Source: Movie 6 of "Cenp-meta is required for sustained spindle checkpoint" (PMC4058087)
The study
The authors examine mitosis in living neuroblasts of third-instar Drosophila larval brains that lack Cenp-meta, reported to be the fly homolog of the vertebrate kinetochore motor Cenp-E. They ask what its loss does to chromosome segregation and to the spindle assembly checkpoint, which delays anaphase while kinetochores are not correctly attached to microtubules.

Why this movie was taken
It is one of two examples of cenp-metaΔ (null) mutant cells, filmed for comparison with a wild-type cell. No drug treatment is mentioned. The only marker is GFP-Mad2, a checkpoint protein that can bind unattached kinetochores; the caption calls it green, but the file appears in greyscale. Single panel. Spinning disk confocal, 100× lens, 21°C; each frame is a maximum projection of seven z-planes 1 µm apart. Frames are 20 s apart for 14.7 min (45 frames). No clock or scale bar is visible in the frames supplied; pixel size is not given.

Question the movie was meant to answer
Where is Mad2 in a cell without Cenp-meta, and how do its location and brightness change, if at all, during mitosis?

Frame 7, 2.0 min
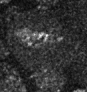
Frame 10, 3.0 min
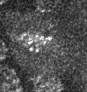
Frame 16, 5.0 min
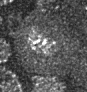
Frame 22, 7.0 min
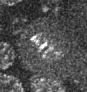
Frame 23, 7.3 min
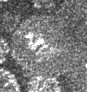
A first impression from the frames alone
The row of Mad2 foci turns, but individual bars keep nearly the same slant. Seen: many elongated Mad2 foci already slant one way at 1.7, 2.3, 2.7, 3.7 and 4.3 min, while the row lies nearly crosswise in the field. They keep about that slant at 5.3-7.0 min, after the row has turned. The row therefore ends up roughly perpendicular to bars that turned much less. Inference: if the bars mark the sister-kinetochore or k-fibre axis, the spindle may have kept its axis while chromosomes settled into a plate across it. That would be alignment without Cenp-meta, and it challenges the earlier conclusion that the spindle rotated. Artefact alternative: several spots and stripes in neighbouring cells share the slant (4.3, 13.7 and 14.7 min), so sample drift between z-planes or an uneven point spread could stretch everything one way. There are exceptions, including more level bars at 4.0 min and a streak along the row at 7.7 min.

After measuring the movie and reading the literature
Bars' constant slant is partly a field-wide smear
In one dividing fly stem cell the row of Mad2 spots turns by about 37 degrees while the spots stay slanted near 30 degrees, but all five surrounding regions measured slant the same way, so the steady slant cannot be used to show that the spindle stayed still.

What would be needed first: raw z-planes to identify the smear and a spindle marker to know the axis. Neither exists here, so the inference that the spindle stood still cannot be decided. All of this concerns one cell.

During mitosis sister kinetochores face opposite poles, so an elongated Mad2 spot could mark the spindle axis. The first reader saw the row of foci turn while the bars kept their slant, and inferred that chromosomes gathered into a plate across a fixed spindle.

The description is partly right. The row lies at 0° until about frame 9 and at -37° by frames 20-22. Foci average 31°, 32° and 30° in early, middle and late frames, and autocorrelation gives 29-36°. Individual foci scatter widely, and the brightest shift from 25° to 40°. Crowding does not create the slant.

The control weakens the interpretation. Objects with no part in this spindle lean the same way: in 5 of 5 regions outside the row the mean slant is 26-38°, while noise is nearly isotropic. The other mutant Mad2 movie has no shared slant and the wild-type one a weak 11°. A simulated fixed smear survives a turning row. What makes the smear is untested. Drift between planes is not supported, because jitter runs along -2°; a tilted point spread remains possible.

Several results go against smear alone. The row is more anisotropic than the field. In early frames it exceeds the field at SNR 4-5, at 32-38°, but not at SNR 6-7. In late frames it exceeds the field only among brighter foci, at 54-55°, close to the plate normal of 53° (20 foci at SNR 6, 13 at SNR 7). This fits bioriented sisters or Mad2 streaming along fibres, which the paper reports. Neighbouring nuclei also lean less clearly in frames 14-22, and row and field do not covary by frame.

Thus a real axis across the late plate is plausible, but the early direction lies close to the smear, so the axis before the turn is unknown. Turning of the surroundings is also open: the line between two nuclei shifts from 8° to -13°.

The paper does not discuss these angles; Fig. 3C shows the bars without comment, and Fig. 2 shows other cells. Searches found no direct precedent. I judge it about 65% likely that smear is the main reason for the constant slant.

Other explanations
1. Spindle fixed while chromosomes settle into a plate across it (the reader's inference), about 15-20%. For: late bright foci exceed the field at 54-55°, near the plate normal of 53° (13-20 foci); smear plus real bars at 53° simulates 40° and 44° against 29° and 38° observed; early excess at SNR 4-5. Against: the early excess lies at 32-38°, close to the smear, and is not significant at SNR 6-7, so the axis before the turn is not established; no spindle marker.
2. Spindle, cell or tissue turning with the row, about 15%. For: the line joining two neighbouring nuclei goes from 8° to -13°, the same sense and roughly half the size of the row's turn; focus change or deformation could also do this. A real turn of bars may be hidden by the smear. Against: bright foci shift from 25° to 40°, the opposite sense.
3. Camera noise or compression: unlikely as main cause (background aspect 1.03-1.06).
4. Crowding along the row: unlikely as main cause; unsmeared simulated spots give 0.01-0.02.
5. Mad2 streaming along k-fibres, reported by the paper: fits a late real excess across the plate, cannot explain the slant in neighbouring interphase nuclei. Not tested separately from sister-pair elongation.

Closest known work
PMC4058087 (source, opened) is nearest: same cell, Mad2 streaming toward poles and persistence on polar kinetochores; it does not measure row or bar angles. PMC6138640 (passages opened): division-axis maintenance in larval neuroblasts; mentions possible whole-neuroblast rotation, not a kinetochore row turning against its bars. PMC4660220 (passages opened): Mad2 dynamics in aurA neuroblasts; no bar angles in the passages read. PMC4282051 and PMC7475649 (abstract openings only): chromosome congression with and without CENP-E in general. Left as new: only the measured turn of one row, and a threshold-dependent late elongation across it; neither supports a claim about spindle behaviour.

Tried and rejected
Sample drift as cause of the smear: jitter axis is -2°, not +27°. Structure-tensor angles were pulled by the row and replaced. Round-spot null in both row orientations showed no slant. Per-frame coupling of row and field slant: none (r 0.07). Late averages viewed for a division axis; the grey area at lower right could not be assigned to a daughter cell. Nuclear autocorrelation in the other movies also shows elongation at other angles, perhaps from nuclear edges, so spot fits were preferred. The earlier reading that the early row does not exceed the field was withdrawn: it holds at SNR 6-7 but not at 4-5.

